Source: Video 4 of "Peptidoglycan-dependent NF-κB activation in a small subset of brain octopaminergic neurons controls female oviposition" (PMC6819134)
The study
The authors ask which neurons of adult female Drosophila respond to peptidoglycan, a bacterial cell wall component, and how this relates to egg-laying. They focus on octopamine-producing (Tdc2+) neurons that also express a reporter (pLB1) for the immune regulator PGRP-LB.

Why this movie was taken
It is the peptidoglycan test of the ex vivo calcium imaging; a separate movie shows the Ringer's solution control. A brain dissected from a 5-7 day-old female is pinned in Ringer's solution and filmed on a spinning disk confocal (20x air objective) in the posterior VM III region. The calcium sensor GCaMP6s (brighter when calcium rises) is expressed only in cells that are both pLB1+ and Tdc2+. Peptidoglycan solution (final 100 µg/mL) is added during recording; the frame of addition is not marked in the two frames seen. Single panel, 64 by 64 pixels, apparently false-coloured by intensity (dark blue low, green to yellow higher; colour scale not given). One image every 2 s, 101 frames. No clock or scale bar seen.

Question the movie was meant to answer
Does the GCaMP6s signal of the labelled VM III neuron(s) change when peptidoglycan is applied to the isolated brain, and if so how and over what time?

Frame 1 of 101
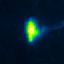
The system is a small group of octopamine-producing neurons in the posterior VM III cluster of the fly brain, here isolated from gut, ovary and sensory organs. Tdc2 makes tyramine from tyrosine, and a second enzyme converts it to octopamine, which in flies promotes ovulation and egg release. These neurons also express the PGRP-LB reporter. PGRP-LB is an amidase that degrades peptidoglycan, so its expression hints that they handle this bacterial signal themselves. Earlier work linked peptidoglycan to reduced egg-laying through NF-κB signalling in octopaminergic neurons. The experiment asks whether peptidoglycan reaching the brain also changes their calcium, and so probably their firing; a response could be direct or relayed by other brain cells.

At the start, the labelled neuron already has a strong GCaMP6s signal in its cell body, while a much dimmer process, probably its primary neurite, leaves from one side. The neuron may therefore be tonically active with raised resting calcium, leaving room for a fall as well as a rise, but high sensor expression would look the same. The weak neurite signal probably reflects its small volume. At this resolution, two overlapping cell bodies cannot be excluded. This single frame sets the baseline, presumably before peptidoglycan arrives.

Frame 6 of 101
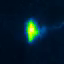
The neuron loses a little of its GCaMP6s signal over these first 10 s, without any abrupt change. The cell body falls by about 4% in small steps, which is more than the image-to-image flicker, while the dim process keeps its signal. An early loss like this could be fast initial bleaching or the cell settling after illumination starts, as easily as slightly falling calcium, so it is not evidence of a response to peptidoglycan.

The absence of sharp peaks says something about the resting state. GCaMP6s signals usually take a second or more to decay after a burst, so a strong burst should have left a trace even at one image every 2 s, and none appears. Either the cell is quiet with abundant sensor, or it fires regularly enough for calcium to blend into a plateau. In many insect neurons, spikes start away from the cell body, so modest firing changes could also be missed here. Peptidoglycan has probably not yet reached the cell, though the addition time is unmarked.

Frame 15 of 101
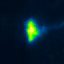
The neuron settles onto a calcium plateau. The small early loss of GCaMP6s ends by about 14 s, and at 28 s the mean signal of the cell body is about where it was at 10 s, with wavering of 1% or so in between. Only the very brightest point is weaker. The neurite base and the far neurite also hold their signal.

A plateau needs calcium entry and removal to be nearly balanced, with pumps and exchangers offsetting whatever enters through channels. The record so far shows no large, slow calcium oscillation, though steady firing is not excluded. Because the early loss has stopped, continuing bleaching must be mild, which would make a later sustained fall easier to attribute to calcium. Without the addition time, the steadiness could mean that peptidoglycan is still absent, or that it has arrived without yet changing calcium in the cell body.

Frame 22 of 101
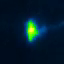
The neuron has begun to lose calcium signal abruptly. The cell body held its plateau until 38 s, then its GCaMP6s signal dropped by about 5% in a single 2 s image and was about 6% lower by 42 s, far more than the flicker before it. The centre and both ends of the cell body dim together, the ends somewhat more, while the neurite base still keeps its signal.

If this is calcium, the cell is probably admitting less through voltage-gated channels, as would happen if it fired less or hyperpolarised, while pumps keep clearing what enters. GCaMP6s could report such a fall within seconds. Bleaching fits poorly, since it should dim the cell smoothly rather than in a step after a plateau. The cell hardly moves sideways as it dims, but a small focus change, perhaps from adding fluid, remains possible. In a neuron given only Ringer's solution, the companion recording shows no such step at this time. The abrupt start might mean that peptidoglycan has just been added, but nothing in the image marks it.

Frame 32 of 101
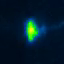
The neuron completes its abrupt calcium fall and then holds a new, lower level. A second drop between 44 and 46 s brings the GCaMP6s signal of the cell body to about 88% of its starting value, and it stays within about 1% of that until 62 s. The neurite base now follows, starting to dim at about 46 s and reaching roughly nine tenths of its starting signal, so the loss is no longer confined to the cell body.

A fall over a few seconds that is then held suggests the cell has settled where reduced calcium entry again matches removal by pumps and exchangers, for example after a drop in firing. It is not a full shutdown unless most of the resting signal is independent of spiking. Bleaching would not stop and start in this way. The delay in the neurite could reflect calcium falling in the soma first, but its signal is faint and noisy. If peptidoglycan was added near 40 s, this would be a rapid partial inhibition; without the addition time, a disturbance caused by adding fluid is also possible.

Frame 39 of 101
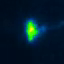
The neuron keeps its lowered calcium level until about 72 s, then begins to slip again. By 76 s the GCaMP6s signal of the cell body is about 3% below its level at 62 s, with the loss falling almost entirely in the last two images. The neurite base has drifted down only slightly over the same time.

The abrupt fall at about 40 s has therefore not recovered, which argues against a brief disturbance and for a lasting change in the balance of calcium entry and removal. The renewed loss is small, but it starts after some 25 s of near steadiness, so simple bleaching, which slows with time, explains it poorly. If peptidoglycan is in the bath, a second, slower phase could reflect its entry through the brain's sheath. A slower sensing route also exists in flies: PGRP-LE detects peptidoglycan inside cells, and egg-laying control in cells marked by this reporter depends on it (PMC5365318).

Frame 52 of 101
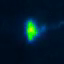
The neuron is now steadily losing calcium signal. From about 74 s to 102 s the GCaMP6s signal of the cell body falls at roughly 2% every 10 s, to about 81% of its starting value, with only a brief partial rebound at 96 s. The neurite base dims in parallel, to a little over four fifths. Because both compartments dim while the cell's outline holds, a fall in calcium through the whole labelled cell is the best reading, though slow defocus could add to it.

The rate matters. The cell lost signal about four times more slowly on its plateaus before 38 s and between 46 and 72 s, and bleaching under constant light should slow, not speed up. Falling calcium entry, for instance from progressively reduced firing, fits this second phase. A spot far from the cell appears in a single image at 84 s and is gone in the next. It is probably a passing particle. If it did mark peptidoglycan addition, both the abrupt fall at 40 s and the start of this slower phase came first and could not be caused by it.

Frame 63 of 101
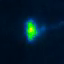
The neuron takes its calcium signal lower still and then stops falling. The cell body loses a further 2% or so in one image at about 108 s and then levels off, ending at 124 s with about 77% of its starting GCaMP6s signal. The centre is weaker than at 102 s as well as the flank, although its brightest point flickers up at 124 s. The neurite base holds at about four fifths of its starting signal.

The slower phase of loss has thus run from about 72 s to 110 s. Levelling off suggests that calcium entry has reached a new, lower balance with removal, with most of the sensor signal still present: some calcium entry persists, or the remaining signal comes largely from abundant sensor at low calcium. A cell that had lost its calcium regulation through damage would more likely load with calcium and brighten. If peptidoglycan arrived before or at the first drop, the cell's response is inhibitory in direction and builds over about a minute.

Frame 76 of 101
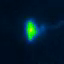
The neuron stays on its new, lower calcium level. At 150 s the GCaMP6s signal of the cell body is within 1% of its value at 124 s, and what looks like dimming of the brightest point is flicker. The neurite base is at most slightly weaker. Centre, ends and flank have all ended up at similar fractions of their starting signal once the cell's slow sideways drift is allowed for, so the fall belongs to the whole cell body.

Forty seconds of steadiness under the same illumination shows that bleaching is now slow, and so is unlikely to have produced the earlier losses. Calcium entry and removal are again nearly balanced, at a lower level than at the start. A modest lasting drop in firing or a small hyperpolarisation would give this result, whereas a transient inhibition should have begun to recover. The neuron given only Ringer's solution in the companion recording shows no loss by this time and is about 4% brighter than at its start.

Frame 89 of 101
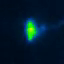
The neuron continues to hold its lowered calcium level, with no further fall by 176 s. The GCaMP6s signal of the cell body is about 1% higher than at 150 s, a dip at about 168 s reversed, and the flank and neurite base are no weaker. This is flicker around a steady level rather than recovery.

Any reduction in calcium entry has therefore levelled off and persisted for more than a minute. The cell is neither excited nor silenced completely: more than three quarters of the starting sensor signal remains. A lasting partial inhibition would suit a modulatory neuron whose steady firing sets a standing level of octopamine release, since a modest drop in rate would lower output without stopping it. Whether firing fell cannot be read from the soma alone.

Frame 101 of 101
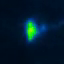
The neuron ends the recording with clearly less calcium signal than it began with. After a brief rise at about 192 s, the GCaMP6s signal of the cell body slips by about 3% over the last few images, to about 76% of its starting value, while the neurite base keeps its level.

Over the whole movie the fall had two main phases: an abrupt drop between 38 and 46 s and a slower one from about 72 to 110 s, followed by some 90 s of near steadiness. The companion Ringer's neuron gained about 7% over the same time, so bleaching at a similar rate is an unlikely cause, though it is a different brain. Peptidoglycan therefore caused no visible excitation, and a partial inhibition is the best reading: less calcium entry, perhaps from reduced firing, with clearance unchanged. That would fit earlier work linking peptidoglycan to reduced egg-laying through octopamine neurons (PMC5365318), since less active neurons should release less octopamine. Transcription driven by NF-κB would probably act over longer times than filmed here; in that work the egg-laying drop in pathway mutants was tested 6 h after infection. The unmarked addition time still keeps cause open.

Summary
Octopamine neurons of the VM III cluster make a transmitter that promotes egg release in flies. The one imaged here also expresses the peptidoglycan-degrading enzyme reporter. It begins with a strong GCaMP6s signal in its cell body, consistent with tonic calcium entry or abundant sensor, and a dim process, probably its primary neurite.

The cell body loses about a quarter of its signal, in stages. It falls by about 4% in the first 14 s, holds until 38 s, and drops abruptly to about 88% by 46 s. It is then level until about 72 s, falls again to about 78% by 110 s, and stays near that level to 200 s. No calcium burst is seen. The neurite base dims too, later and to about 80%. The cell has probably admitted less calcium, perhaps through reduced firing, while pumps kept clearing it.

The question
The labelled neuron's GCaMP6s signal falls by roughly 20 to 30%, mostly between 38 and 110 s, and does not recover (frames 1, 20, 24, 39, 56 and 101). The exact size depends on how the false-colour scale is read. There is no visible excitation. In the companion Ringer's movie the neuron brightens by about 7% over the same time, so the fall is not a general feature of this recording. Its steps, with a plateau between them and a late steady level, do not fit simple bleaching either.

The direction therefore fits peptidoglycan lowering calcium in this cell. Cause is not fully established, because addition is unmarked and each movie shows one neuron. The abrupt drop at about 40 s would suit addition near that time, but this is a guess. A spot seen in a single image at 84 s is probably a particle; if it marked addition, more than half of the loss came before it. Repeats across brains are needed.

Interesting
First, the fall has a fast phase of a few seconds and a slower phase of about 40 s. The fast one could be a direct or relayed electrical effect, and the slow one peptidoglycan building up in the tissue or acting inside the cell. Transcription driven by NF-κB is probably too slow for the first. My confidence is low. Imaging brains that lack PGRP-LE, or with synaptic transmission blocked, would separate these routes.

Second, the neurite base holds its signal at the first drop and follows several seconds later. Calcium could be falling in the soma first. My confidence is low, because the base is faint and the tissue drifts slightly; that drift also explains most of the apparent extra loss on the flank facing the neurite. Imaging volumes with a calcium-insensitive red reference would test this.

Third, the strong resting signal shows no obvious transients. The neuron may fire tonically, so that inhibition would lower a standing octopamine output. My confidence is low to moderate, as high sensor expression looks the same. Patch recording, or tetrodotoxin during imaging, would show whether the signal depends on spikes.

